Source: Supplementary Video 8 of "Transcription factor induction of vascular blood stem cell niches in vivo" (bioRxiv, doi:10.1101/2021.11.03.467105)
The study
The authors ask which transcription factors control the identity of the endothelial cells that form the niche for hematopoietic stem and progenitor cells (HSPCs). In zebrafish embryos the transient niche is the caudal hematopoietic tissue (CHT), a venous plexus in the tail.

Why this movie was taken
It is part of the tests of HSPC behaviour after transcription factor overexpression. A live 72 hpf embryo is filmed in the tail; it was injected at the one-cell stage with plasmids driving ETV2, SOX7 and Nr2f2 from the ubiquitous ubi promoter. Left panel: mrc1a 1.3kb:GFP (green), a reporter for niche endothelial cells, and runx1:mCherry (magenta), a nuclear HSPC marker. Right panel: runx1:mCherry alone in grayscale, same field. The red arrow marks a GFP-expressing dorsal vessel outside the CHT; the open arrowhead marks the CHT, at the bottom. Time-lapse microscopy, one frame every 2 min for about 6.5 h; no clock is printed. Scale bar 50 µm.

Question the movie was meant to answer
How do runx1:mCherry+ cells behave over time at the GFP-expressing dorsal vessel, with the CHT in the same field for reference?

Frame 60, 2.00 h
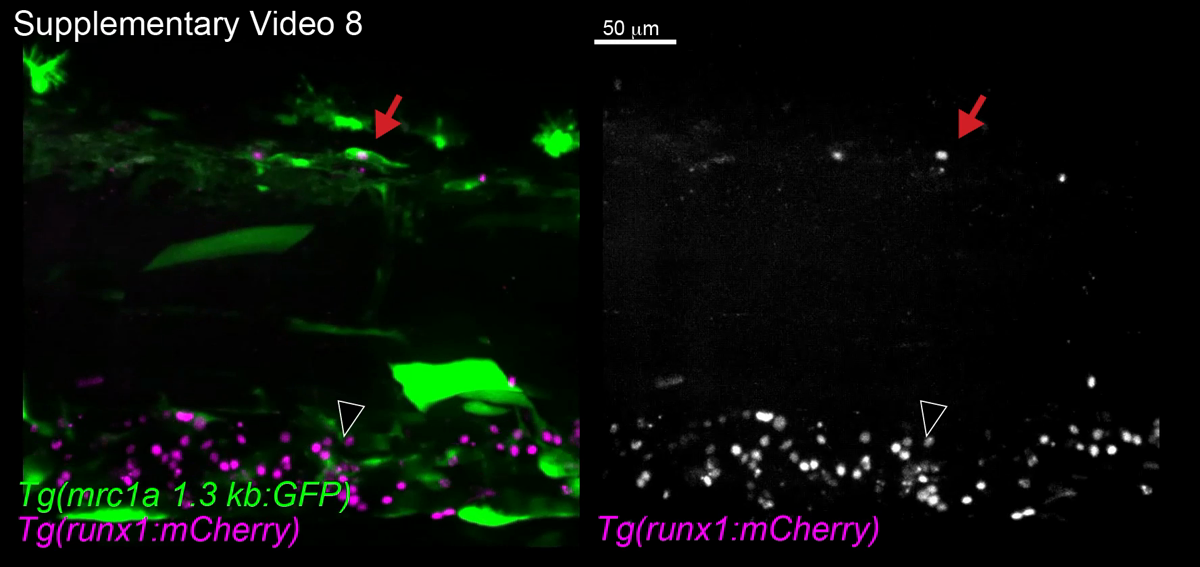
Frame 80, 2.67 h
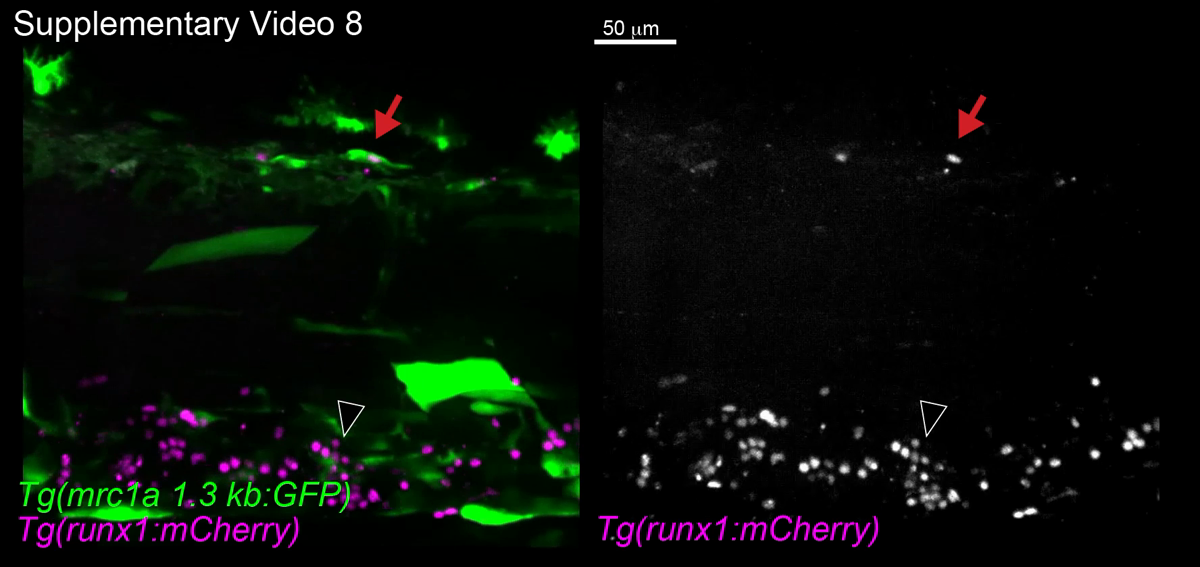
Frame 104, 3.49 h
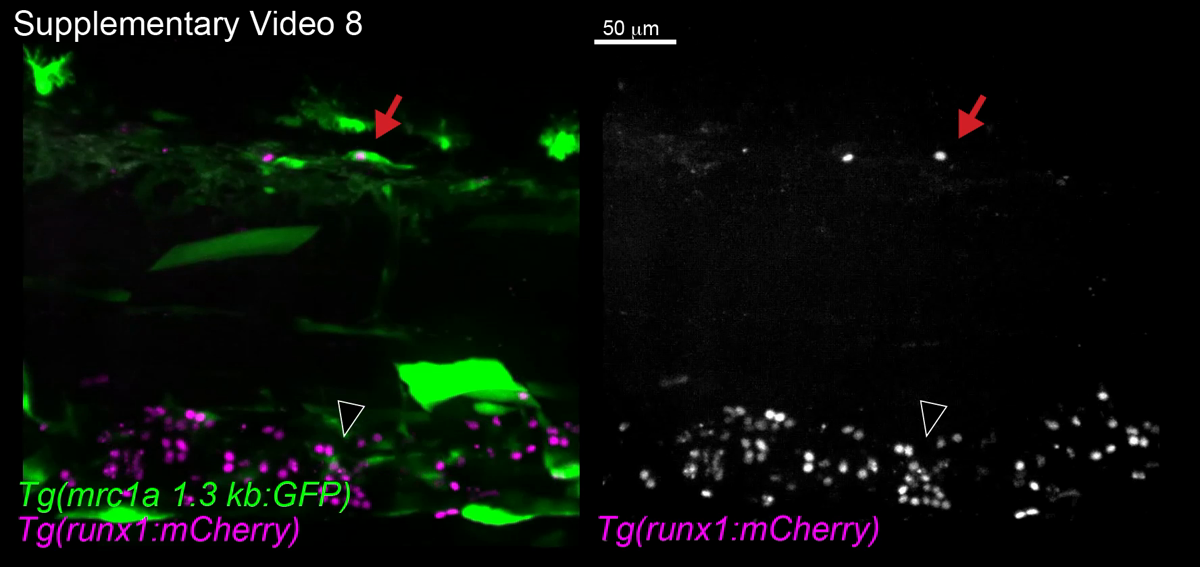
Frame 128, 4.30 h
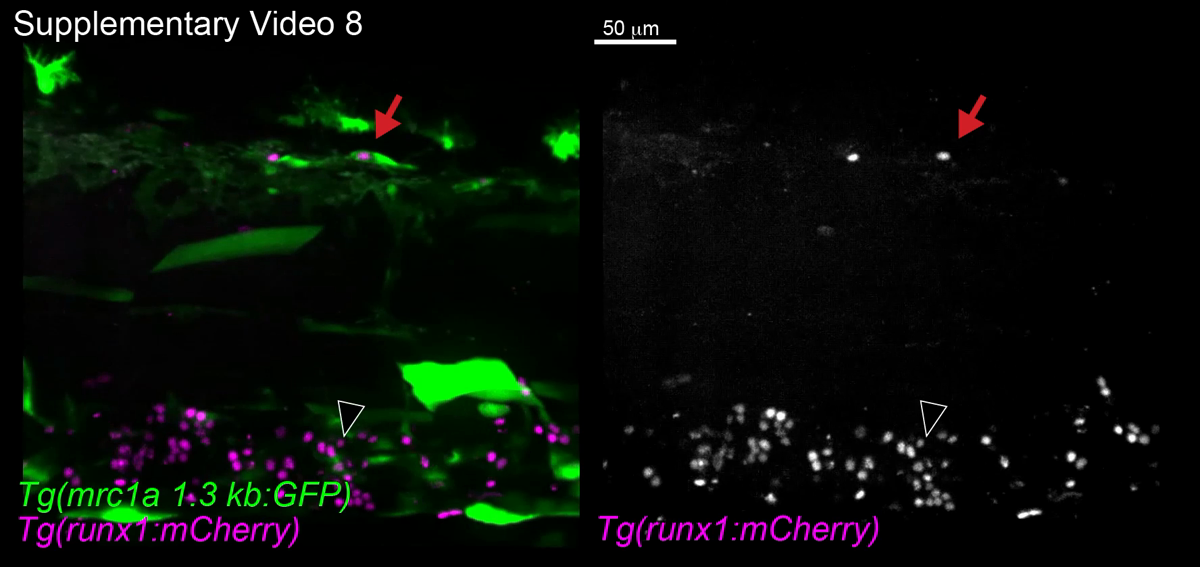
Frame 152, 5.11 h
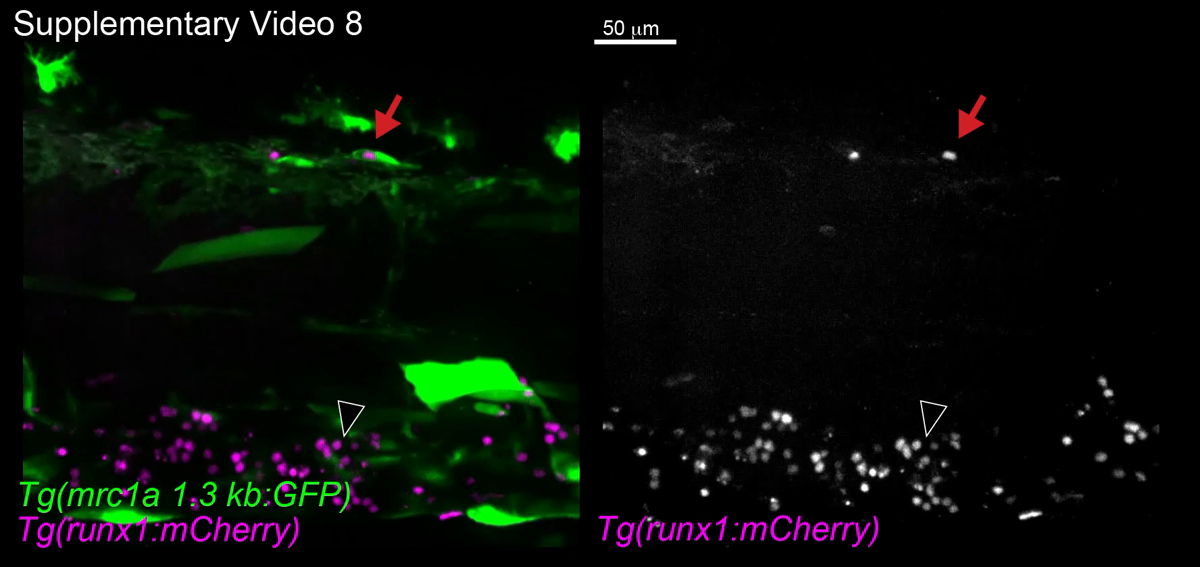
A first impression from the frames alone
A GFP-poor pocket becomes visible around the arrow HSPC just after it stops shuttling. Seen: from arrival to about 3.3 h the runx1:mCherry+ nucleus overlaps bright mrc1a:GFP. By about 3.5-3.7 h it lies in a GFP-poor gap, and by 4.3 h GFP signal outlines it. Its shuttling damps from about 3.1 h, so settling and the pocket come close together, and the same cell very probably divides about 3 h later. Established: CHT endothelial cells can fold around lodged HSPCs. Inference: ectopic GFP+ endothelium may be remodelling around an HSPC, catching a cuddling-like event as it forms. The main alternative is depth: the round HSPC sharpens in the same period, so the focal plane probably shifted.

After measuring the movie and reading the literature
Vessel cell brightness shifts past a settled stem cell
In one zebrafish tail vessel made to resemble a stem-cell niche, the bright part of a vessel-lining cell shifts about 11 micrometres past one blood stem cell soon after that cell stops rolling, exposing it in a dim space that probably existed already; whether the stem cell caused this is untested.

One event in one vessel was examined, and no other movie repeats it. The tests that would settle it (z-stacks, endothelial nuclear or junction labels, a lumen dye, vessels without arriving stem cells) cannot be run here.

A stem cell enters the dorsal vessel at about 1 h, rolls to and fro for two hours, then stops (frames 92-95). The first reader rightly saw it become surrounded by a GFP-poor space. What the pixels show is a handover of brightness. Between frames 95 and 108 GFP at the resting site halves (126 to 60) while GFP just to its right rises (80 to 121). The bright body's centroid shifts about 11 um and stays shifted for about 3 h; GFP over the nucleus drops from about 200 to 79. This is the largest such change in the record: 0.55 on a polarity index, against at most 0.17 elsewhere in this vessel and 0.32 in neighbouring GFP objects.

Focus was the first reader's worry. Two neighbouring GFP objects keep their intensity and sharpness, the CHT is steady, and the stem cell's own red signal does not change. But three results go the other way. A second stem cell, 60 um along the dorsal side, brightens and shifts in the same frames. A spot below blurs slightly, and the GFP profile of the vessel narrows. A local roll, or a change of pressure or flow in the vessel, therefore remains possible. The bright body had also extended rightward twice before the stem cell stopped, and come back, so the order of arrest and shift is suggestive only.

I think a true shift of the thick part of an endothelial cell is the best reading, about 60%. A newly folded pocket is unlikely: two walls with a dark gap are visible before arrival. That the stem cell caused the shift is untested.

In Video 9 the rings are present from the first frame, and a GFP body slides about 10 px after neighbouring stem cells leave. Videos 6 and 7 have no labelled stem cell.

The source paper prints before and after frames of this very cell in Fig. 4c and says ectopic endothelium often forms pockets; Extended Data Fig. 10 shows static examples. It does not describe the transition in what I read. Endothelial pockets around stem cells are known (PMC9391045), and so is migration of endothelial nuclei along tail veins (PMC8318303). The likely nearest paper, Tamplin 2015, could not be opened. What remains is a single, timed example of a known kind of event.

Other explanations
(1) Depth change, or roll/twist of the dorsal vessel: about 30% together. For: the second dorsal HSPC brightens (summed signal about +39%) and shifts in the same frames; spot below blurs. Against: the GFP body beside that second HSPC, the dorsal patch and the CHT stay steady, and a whole-sample focus change should not swap brightness between two adjacent sites while the HSPC there stays constant. A local roll is not excluded.
(2) Two GFP+ cells, one dimming and one brightening: about 10%.
(3) Not exclusive with movement: a flow or pressure change in the dorsal vessel that stops shuttling, narrows the vessel and shifts its cells. For: shuttling stops, GFP height falls 17->14 px, second HSPC shifts. Flow was not measured. At least as plausible as HSPC-induced movement.
(4) Ordinary endothelial motility: a GFP body slides about 10 px in Video 9 after HSPCs leave; a GFP+ cell reshapes in Video 6 with no labelled HSPC.
(5) GFP body blocks the HSPC: against, shuttling ends by f92-95, before the lasting rise from f96, but the gap is only about 4-8 min and earlier extensions occurred, so order is not decisive.
(6) Colour mixing: rejected as cause; mCherry is steady while GFP falls.

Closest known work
Nearest opened: PMC9391045 (Agarwala 2022, eLife; passages). Same: HSPCs lodged in endothelial pockets in zebrafish kidney marrow, and in the CHT by citation of Tamplin 2015. Differs: endogenous niche, in the passages read the lodged state rather than pocket exposure over time.
PMC8318303 (Wen 2021, PLoS Genet; passages). Same: endothelial nuclei migrate along zebrafish tail veins. Differs: pruning, no HSPC, hours.
PMC13370947 and PMC9391035 (passages): background and citations only.
PMC4346256 (Tamplin 2015, Cell, arrival-triggered remodelling of the niche): not openable, probably the nearest of all; known only by title and citation. It may already show this kind of movement. The journal version of the source (Hagedorn 2023) was not found.
Left as new: one timed example in an induced dorsal vessel, with a lengthwise shift of the bright cell part rather than visible wrapping.

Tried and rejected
Splice or stage jump in the window: none. Global gain or bleaching: steady neighbours. HSPC moving off the bright body: it stays at 360-362 px. Bleed-through: cannot give the right-side gain. Wholly new lumen: dark gap and walls precede arrival. Repeat at the second dorsal HSPC: its GFP body did not relocate, but that HSPC itself brightened and shifted, which counts against a clean depth control. Checks were cropped too low; replaced by a check.

